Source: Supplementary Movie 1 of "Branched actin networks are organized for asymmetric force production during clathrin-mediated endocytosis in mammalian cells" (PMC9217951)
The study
The authors use genome-edited human induced pluripotent stem cells (WTC10 line), with endocytic proteins fluorescently tagged at their own genes, to examine how actin assembly relates to individual clathrin-mediated endocytosis sites in live, unperturbed cells.

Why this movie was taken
It is part of the basic description of the edited cells. These are "AD" cells, carrying AP2M1-tagRFP-T (magenta; AP2 adaptor, marker of the endocytic coat) and DNM2-tagGFP2 (green; dynamin2, marker of the neck and scission module). Overlap of the two colours looks white. No actin marker is shown and no drug treatment is mentioned. It is a single two-colour panel of the basal plasma membrane, filmed by TIRF microscopy, which shows only fluorescence close to the coverslip. Channels were taken one after the other, at 1 s per frame for 4 min (241 frames; printed clock 00:00 to 04:00, min:s). Playback is 10 frames/s. Scale bar 5 µm.

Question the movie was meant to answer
How do the AP2 and dynamin2 signals behave over time at the basal membrane, and how do they relate to each other in space and time?

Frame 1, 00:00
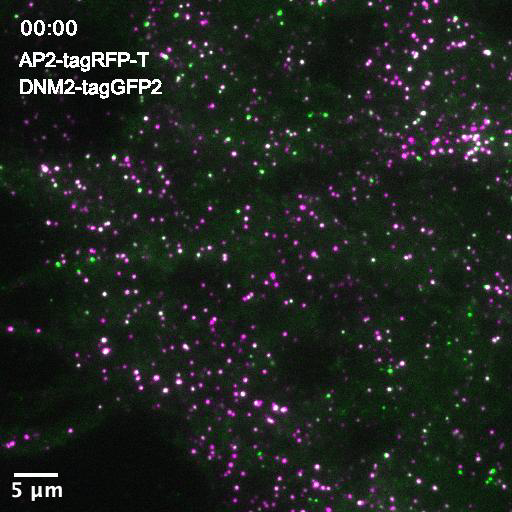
The basal membranes of these stem cells are taking up cargo through many clathrin-coated pits at once, each at its own stage. AP2 binds PI(4,5)P2, cargo and clathrin, so it marks the coat from its start. Dynamin2 is a GTPase that, in other work, is recruited at low levels while the pit matures, then peaks as it assembles around the neck and cuts the vesicle free; the coat is then shed. Because both proteins are tagged at their own genes, the cells should keep near-native amounts, and the movie can test whether dynamin2 follows AP2 at each site and whether both then vanish.

In this first frame, hundreds of separate, diffraction-limited AP2 spots dot the membrane, sparse in some areas and crowded in others, including near some cell margins. Many carry AP2 with little dynamin2, as expected of coats still growing; others carry both, probably later pits. A few brighter or touching spots could be clustered pits or longer-lived plaques. A minority show dynamin2 with little AP2, perhaps pits that have lost most of their coat, or dynamin2 working elsewhere. The faint dynamin2 haze is probably a cytosolic and membrane pool available for recruitment. One frame cannot give order or lifetime, so these stages remain inferences.

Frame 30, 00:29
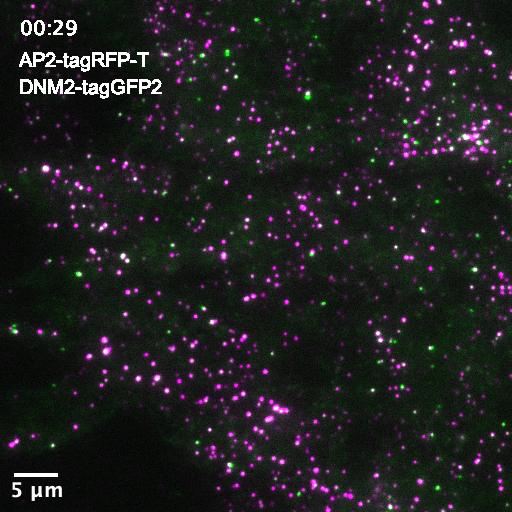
Individual pits are now turning over while the cells hold their overall uptake pattern: dense and sparse patches stay put, but many individual spots have been replaced. A lone pit carrying both markers, upper-left of a bright AP2 pair, is present at 00:05 and gone by 00:10. Fast loss of both signals fits scission and uncoating, with the vesicle leaving the evanescent field. Beside that pair, a new AP2 site appears within the first few seconds and nears its full AP2 level by about 00:15-00:20, with dynamin2 low and fluctuating, as expected of a growing coat. Farther up, an AP2 site is strongly dynamin2-positive by 00:24-00:27, though its dynamin2 fluctuates beforehand, so recruitment may not be a single step. The bright AP2 pair itself persists for all 29 s, perhaps a plaque or slow pits.

A dynamin2-rich, AP2-poor spot lasts about 20 s before fading, long for a pit that has merely shed its coat; dynamin2 acting elsewhere now seems likelier there. The dynamin2 haze drops within the first 2 s and is then level, so it is probably an effect of the first exposures; the first frame may make double-labelled spots look slightly too common.

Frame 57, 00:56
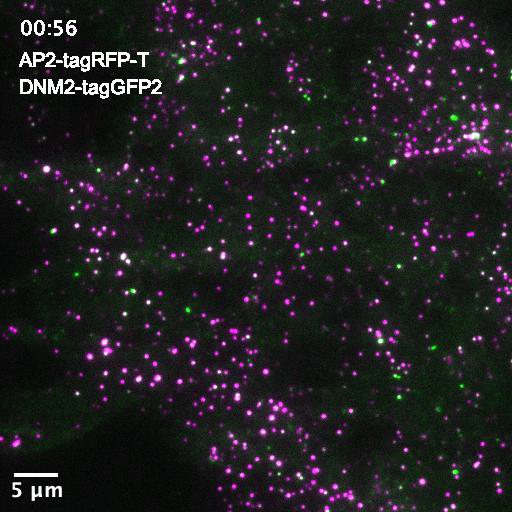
Neighbouring pits mature on independent schedules. In a pair less than 1 µm apart, toward the lower right, both sites carry AP2 and dynamin2 at 00:29. By 00:38 the upper site is mostly AP2 again, so dynamin2 there has receded without the coat leaving. The lower site keeps both markers and shifts toward dynamin2 by 00:52-00:56, as expected of a late pit around neck assembly and coat loss, though its disappearance has not been seen.

The bright touching AP2 cluster nearer the bottom breaks into dimmer, separate spots. One part gains dynamin2 around 00:38-00:47, then loses a double-labelled spot by 00:52, so this cluster is probably several pits, at least one budding, rather than a single inert plaque.

Dynamin2 alone does not mark scission: another bright pair, left of centre, still holds both markers at 00:56. The AP2 pair noted earlier also persists. New dynamin2-rich spots with little AP2 keep appearing, their role unresolved.

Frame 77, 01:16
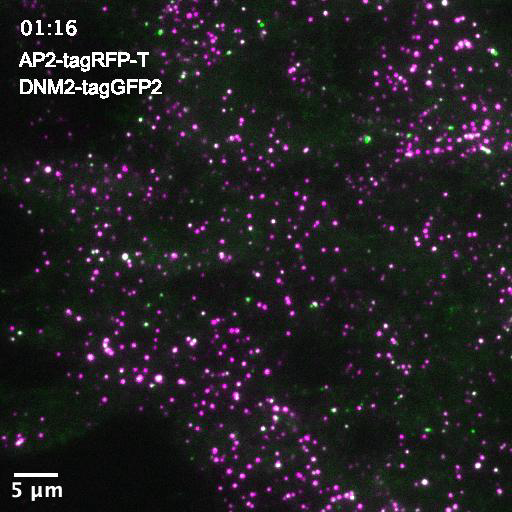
Pits caught late in maturation now finish, and the two markers do not part in the same way at each. In the pair toward the lower right, the lower site is dynamin2-rich to about 01:06, dim by 01:08 and gone by 01:11, while its upper neighbour keeps AP2; here dynamin2 outlasts the coat. The bright pair left of centre also changes: its lower member leans toward dynamin2 at 01:06-01:09, then shrinks to a small double-labelled remnant by 01:16, while the upper still carries both. Because a neighbour under 1 µm away remains each time, focus drift cannot explain the loss; scission with uncoating is likely, though neither marker proves a vesicle was released.

Just below that pair, dynamin2 brightens at 01:05-01:09 about 0.5 µm to one side of an AP2 spot and is lost by 01:11, before the AP2 spot fades. Either the dynamin2-rich pit was a separate neighbour that had already lost its coat, or dynamin2 left first, so the order there cannot be read. Farther down, two adjacent AP2 sites gain dynamin2 around 01:13, perhaps starting their late phase, while larger AP2 sites persist. The isolated dynamin2-rich, AP2-poor spot vanishes by 01:03. It had been building for about 10 s before 00:57 with little AP2, so it is unlikely to be just the remnant of a shed coat.

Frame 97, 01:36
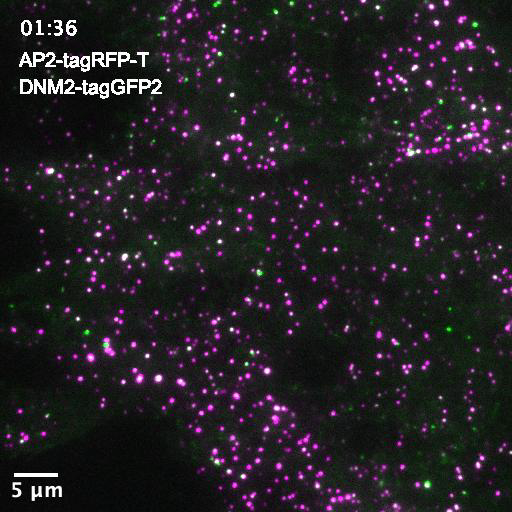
Several pits now run the late sequence in plain view, strengthening the order AP2 first, then dynamin2, then loss. One pit in the lower left is mostly AP2 at 01:16, dynamin2-rich by 01:23, faint at 01:26 and gone by 01:29, while close neighbours remain. That speed fits neck assembly, scission and uncoating, though release itself is not seen. Nearer the centre, a lone AP2 site acquires dynamin2 more slowly, becoming dynamin2-rich by 01:33-01:36.

A large AP2 cluster to its left gains dynamin2 at only one end from about 01:23; by 01:36 that spot is dynamin2-rich between AP2-rich neighbours. Probably one pit in the cluster is maturing alone, so dynamin2 is recruited locally. Two large AP2 sites just below keep their coats throughout.

Dynamin2 also flares beside a row of AP2 sites from about 01:23 to 01:29, with little AP2 of its own, then vanishes by 01:33: perhaps a weakly coated late pit, or separate dynamin2 activity.

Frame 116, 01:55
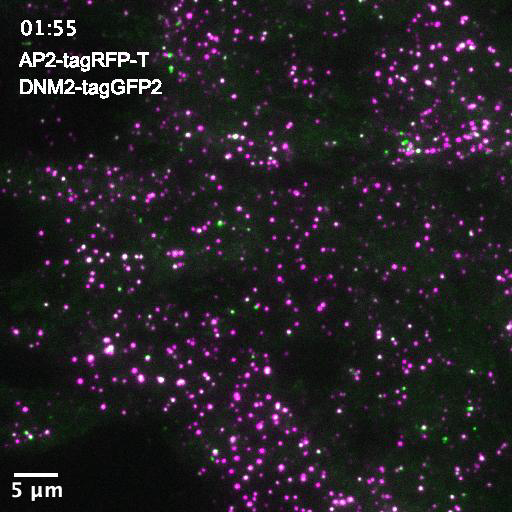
Dynamin2 now acts repeatedly, and locally, within a coat cluster that survives. In the large AP2 cluster at lower left, the dynamin2-rich spot seen at 01:36 is gone by 01:39 while its AP2-rich neighbours stay. A second dynamin2 flare appears on the cluster's lower part at 01:46, and AP2 and dynamin2 still overlap there at 01:55. Several pits probably share this patch and mature in turn, though one persistent coat budding or recruiting dynamin2 repeatedly would look similar.

The lone pit nearer the centre completes its sequence: it is dynamin2-rich at 01:36, weakens by 01:42 and is lost by 01:46. Farther up, a double-labelled pit turns strongly dynamin2-rich from 01:49, peaks near 01:52 and still leans to dynamin2 at 01:55. Just below it, a double-labelled pit and an AP2-rich neighbour about 0.7 µm away give way by 01:42 to one mostly-AP2 site, so the double-labelled pit probably ended beside a surviving coat, unless it merely lost its dynamin2.

The surviving upper member of the bright pair left of centre leans toward dynamin2 at 01:42-01:46 yet persists, so a dynamin2 rise need not end a site.

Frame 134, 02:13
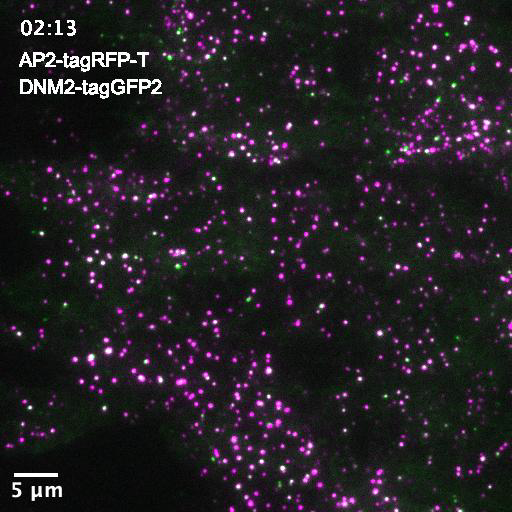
Pits in the lower-left cell keep switching from coat-rich to dynamin2-rich one at a time. Just beneath a row of touching AP2 sites, one spot carries both markers at 01:55, leans toward dynamin2 by 02:07 and is clearly dynamin2-rich at 02:13. The row keeps its AP2, which again argues for a local trigger; the pit's end is not yet seen. The dynamin2-rich pit farther up is gone by about 02:02, completing its sequence.

Another site, near the persistent cluster, keeps both strong AP2 and strong dynamin2 for all 18 s, with the dynamin2 lying toward one side of the coat, so the late state can be prolonged or stall.

Between these regions, a dynamin2 structure leaves a coat behind. It brightens against the edge of an AP2 site by 01:55, stretches out, separates by about 02:00 and travels roughly 1 µm toward a double-labelled pit before disappearing between 02:04 and 02:07; the AP2 site it came from remains. The stationary pit remains too and becomes dynamin2-rich. Dynamin2 probably rides on a tubule or vesicle here, possibly one drawn from the coated site, although separate short-lived spots could mimic motion.

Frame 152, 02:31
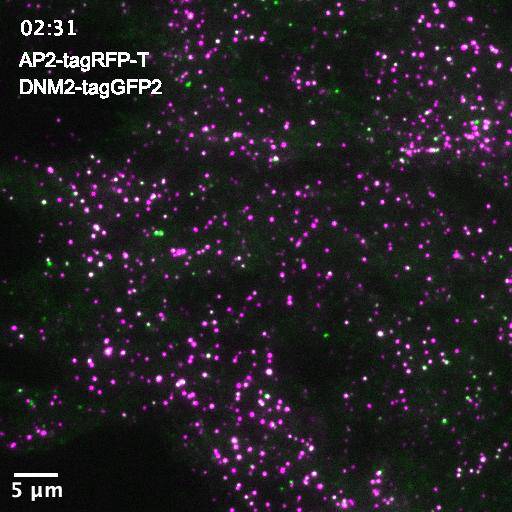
Dynamin2 finishes at one site and builds at another that begins as two small coated spots. Beneath the row of touching AP2 sites, the pit seen turning dynamin2-rich at 02:13 brightens to 02:16, becomes elongated and uneven by 02:19-02:22, then fades and is gone by 02:31. The row keeps its coats, supporting local completion, probably scission. The drawn-out, irregular loss suggests two nearby pits or a moving neck or vesicle rather than a single clean burst.

About 4 µm away, a double-labelled spot seen at 02:13 and a weaker AP2 neighbour roughly 0.6 µm beside it gain dynamin2 together, from about 02:21 at the neighbour, and become two strong dynamin2 lobes by 02:25 that persist at 02:31. AP2 is dimmer than the dynamin2 but still detectable in both lobes. Two adjacent pits reaching their late phase together is therefore the simplest reading, though a shared tubule or a clathrin-independent structure beside them cannot be excluded.

In the bright pair at lower left, one member already carries strong dynamin2 at 02:13. A dynamin2 speck appears briefly at its side around 02:17, and both of its markers shrink by 02:29-02:31 while the AP2-rich partner stays: perhaps a pit, or part of a patch, finishing beside an independent coat.

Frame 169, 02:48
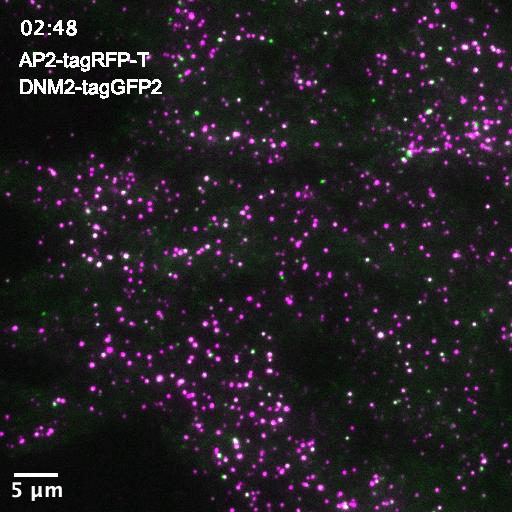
The two-lobed dynamin2 structure left of centre now disassembles. Both lobes are strong to 02:34, dim unevenly by 02:37, and only faint fragments remain from 02:40; it is gone by 02:48. That is roughly 15 to 18 s from its rise, and the AP2 that lay beneath the lobes fades with them instead of surviving. A limited burst that starts on two small coats and ends with both fits two neighbouring pits completing together, although clathrin-independent fission beside them remains possible.

A double-labelled pit in the lower-left cell follows the usual order more slowly: it becomes dynamin2-rich by 02:37, looks elongated around 02:39 with dynamin2 extending to one side, then shrinks to a small spot that still carries dynamin2 at 02:48 while adjacent AP2 sites stay. Of the double-labelled pits left of centre, a lower one is lost by 02:48 while one above it keeps both markers, again showing independent timing.

In the dense cell at upper right, dynamin2 builds at one end of an AP2-rich row and recedes at the other. Probably separate pits in the row mature in turn.

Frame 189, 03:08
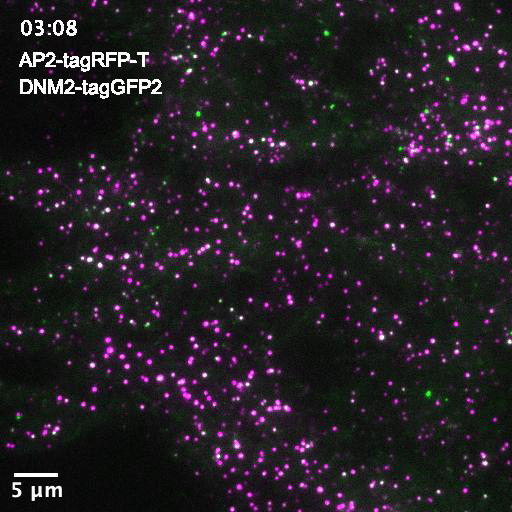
Coat-to-dynamin2 handover continues site by site, with very different durations. In the left-hand cell, a double-labelled pit present at 02:48 becomes dynamin2-rich by 02:55, swells in signal through 02:58-03:01 and is largely gone by 03:05. This fits neck assembly, scission and uncoating, though the broad signal could include two pits. Dynamin2 also flares just beneath a row of touching AP2 sites from about 02:49, stays strong to about 03:01 and is lost by 03:05 while the row keeps its coats, so recruitment again looks local.

At the AP2-rich row in the upper-right cell, strong dynamin2 lasts until 03:05, then drops sharply by 03:08, leaving mostly AP2. Dynamin2 can therefore be held for many seconds and released quickly without the whole patch ending.

A dynamin2-rich, AP2-poor spot in the upper cell stays nearly still for all 20 s. It sits where a coat had been visible: AP2 was still present at 02:44, fades by about 03:00, and dynamin2 stays strong. A stalled neck or a coat-free pit that keeps its dynamin2 is therefore plausible. Farther right in the upper region, another AP2 site gains dynamin2 from about 02:47 and slowly loses AP2. An isolated AP2-poor spot at lower right, visible from about 02:55, brightens by 03:03 and is still there at 03:08; its identity is open.

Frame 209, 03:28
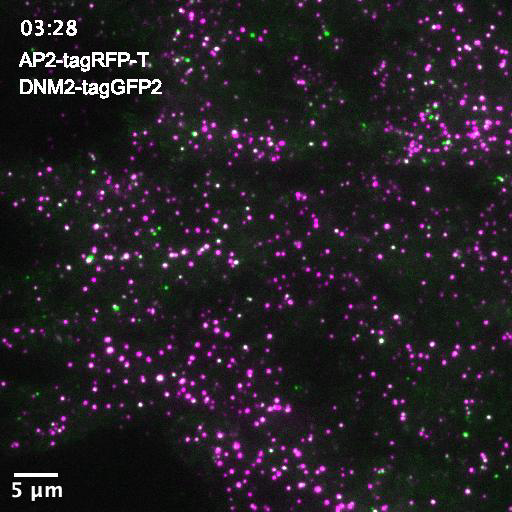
Dynamin2 builds gradually on coats that already exist. In the left-hand cell, one AP2 site with little dynamin2 at 03:08 carries both markers by 03:15-03:18 and is strongly dynamin2-rich by 03:25, the dynamin2 lying to one side of the AP2 that is retained at 03:28. The roughly 15 s rise fits a pit passing from coat growth to neck assembly; its end is not yet seen.

At a second AP2 site, near the cell margin, dynamin2 climbs from about 03:11, stays strong at 03:18-03:25, then drops by 03:28, leaving a smaller double-labelled spot. One pit may have budded from a shared patch, or dynamin2 may be leaving a pit that has not yet finished.

In a bright double-labelled pair farther up, the lower member is reduced to a small, mostly AP2 spot by about 03:25 while the upper gains dynamin2 and persists, again showing independent timing.

The AP2-poor dynamin2 spot in the upper cell is lost by about 03:19, some 30 s after its dynamin2 rose and 20 s after its coat faded, so it was a slow ending rather than a permanent structure. The other upper site, farther right, is now dynamin2-rich after about 40 s and has lost most of its AP2, so a second late site is lingering. The isolated spot at lower right is gone by about 03:11.

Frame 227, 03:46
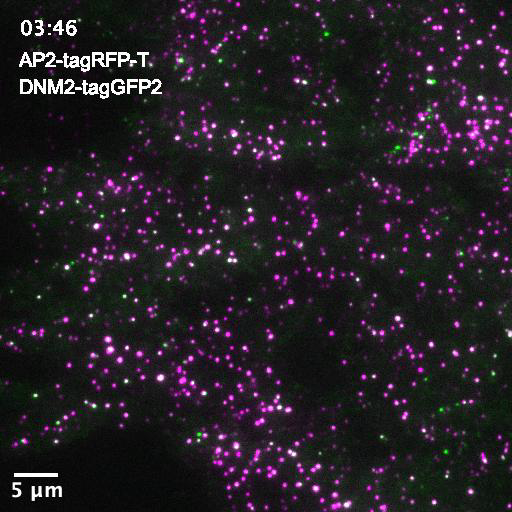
Individual coats reach the dynamin2 stage and then take different paths, some ending and others surviving. In the left-hand cell, the dynamin2-rich pit that still held AP2 at 03:28 loses its dynamin2-rich side by about 03:34, and a small AP2-positive spot is left that fades by about 03:40. Dynamin2 leaving a few seconds before the last AP2 fits either scission from part of a coat or slow loss of the remaining coat. The site near the cell margin behaves similarly: its dynamin2 recedes, a small AP2 spot remains at 03:34, and the whole site is gone by 03:36, so its earlier dynamin2 drop was followed by completion.

An AP2 site just below the row of coats gains dynamin2 from about 03:33, peaks at 03:40-03:42 with dynamin2 extending to one side, and drops back by 03:45 with its coat intact. Farther down, another AP2 site gains dynamin2 gradually, peaks around 03:35-03:40, then loses most of it by 03:46 while its coat remains. At both, dynamin2 may have disengaged without cutting, or one pit may have budded from a shared patch. At the right end of the row, two adjacent coats become double-labelled together by 03:46, perhaps coincidentally.

The lingering upper dynamin2 spot persists about a minute after its dynamin2 rose, now with little AP2. Several AP2-poor spots in the left-hand cell fade by 03:34, so this class probably mixes brief and stalled structures.

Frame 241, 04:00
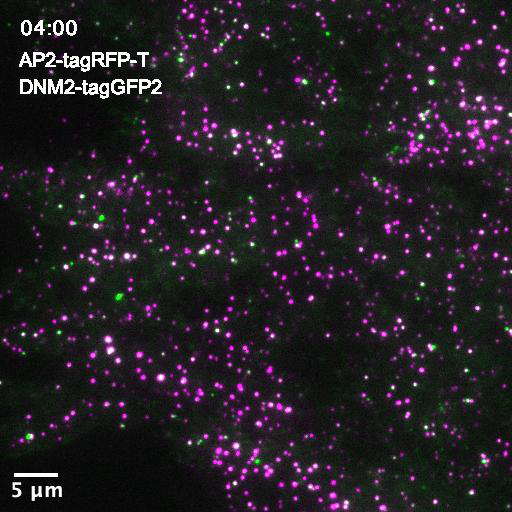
Pits are still reaching the dynamin2 stage and ending independently as the recording closes. In the left-hand cell, one isolated double-labelled pit becomes dynamin2-rich by 03:53-03:55 and is essentially gone by 04:00. The two coats at the right end of the row, double-labelled together at 03:46, finish in turn: one is lost by about 03:55, and the other becomes dynamin2-rich by 03:58 and dims by 04:00. Their shared start therefore did not bring a shared end. The AP2 site just below the row keeps its coat while its dynamin2 falls to a low level.

Two sites show dynamin2 parting from the coat sideways. Farther down, a dynamin2 spot separates from a double-labelled site at 03:53-03:54, shifts by roughly 0.5 to 0.9 µm and fades, while AP2 dims more slowly where it was. Elsewhere, a pit is dynamin2-rich by 03:47, loses its AP2 by about 03:57 and keeps brightening as it moves about 0.6 µm while nearby coats stay put. Dynamin2 may be on a moving neck, tubule or vesicle, or a second structure may have appeared beside it; its end is not recorded.

The lingering upper dynamin2 spot persists. Overall, AP2 usually precedes a local dynamin2 rise and near-simultaneous loss of both, but surviving coats and lingering dynamin2 show that neither marker alone proves scission.

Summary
The basal membranes of these stem cells take up cargo through hundreds of clathrin-coated pits that run on independent schedules. AP2 marks the growing coat. Dynamin2, known from other work to assemble around the neck and cut it, rises later on many of these coats. One lower-left pit went from mostly AP2 at 01:16 to dynamin2-rich at 01:23 and was gone by 01:29. Elsewhere dynamin2 built over about 15 s (03:08-03:25), its bright phase ended by 03:34 and the last AP2 faded by about 03:40. Close neighbours often kept their coats, so the trigger is probably local.

Other sites departed from this order. Some coats gained and lost dynamin2 yet survived, and one cluster recruited it repeatedly (01:23-01:55). Some dynamin2 sat on structures with little AP2. While single pits turned over, the broad pattern held from 00:00 to 04:00, with the crowded upper-right region staying crowded, so local uptake sites were renewed rather than used up. Detectable AP2 sites even rose by about 20%, which could be real or a slight change in how close the membrane lay to the coverslip.

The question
The movie answers much of it. In space, dynamin2 appears mostly as discrete spots on AP2 sites. In time, among about 1,090 AP2 sites whose appearance and loss were both recorded (20 s or longer, median 54 s), dynamin2 peaked in the last third of the site's life in about two thirds, against 42% for AP2, and after the AP2 peak in 63%. The two signals usually then fell together: where both endings were clean, dynamin2 outlasted AP2 by 2 s or more in only about 5%. In similar edited stem cells the dynamin2 peak is used to mark scission [PMC12956820]. Clear single cases are 01:16-01:29, 01:24-01:46 and 03:46-04:00. Neighbours that stayed visible argue against focus drift.

Crowded pits are hard to separate, the brightest spots are clipped on display, and weak dynamin2 is uncertain. Scission is inferred: neither marker reports vesicle release.

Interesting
First, some coats survive a dynamin2 rise and fall (00:29-00:38, 03:33-03:59), and one patch flares repeatedly. Roughly 30% of the fully recorded sites kept AP2 for more than 15 s after a clear dynamin2 burst. Several pits may share a patch, or dynamin2 may disengage without cutting. In fibroblasts, scission can occur at coats that persist [PMC3062526]. The survival is fairly certain; the cause is not. Super-resolution imaging with a pH-sensitive cargo scission assay could separate these.

Second, AP2-poor dynamin2 is uncommon but varied. Two lingering upper spots (about 02:47-03:19 and 02:47 to the end) began on AP2 sites and kept dynamin2 after the coat faded, so stalled necks or coat-free pits are plausible. A two-lobed burst (about 02:22-02:40) also began on two small coats. Others built up with little AP2 and may be clathrin-independent. I am confident they differ in lifetime, less so in identity. Adding clathrin and endophilin markers, or depleting AP2, would test this.

Third, some dynamin2 parts from its coat sideways: one structure left an AP2 site and travelled about 1 µm (01:55-02:05), and another moved about 0.6 µm while losing its AP2 (03:47-04:00). A tubule or vesicle could be carrying dynamin2, but a second spot appearing alongside would look similar, so confidence in the cause is moderate at best. Faster, simultaneous two-colour imaging with a membrane or actin marker would help.

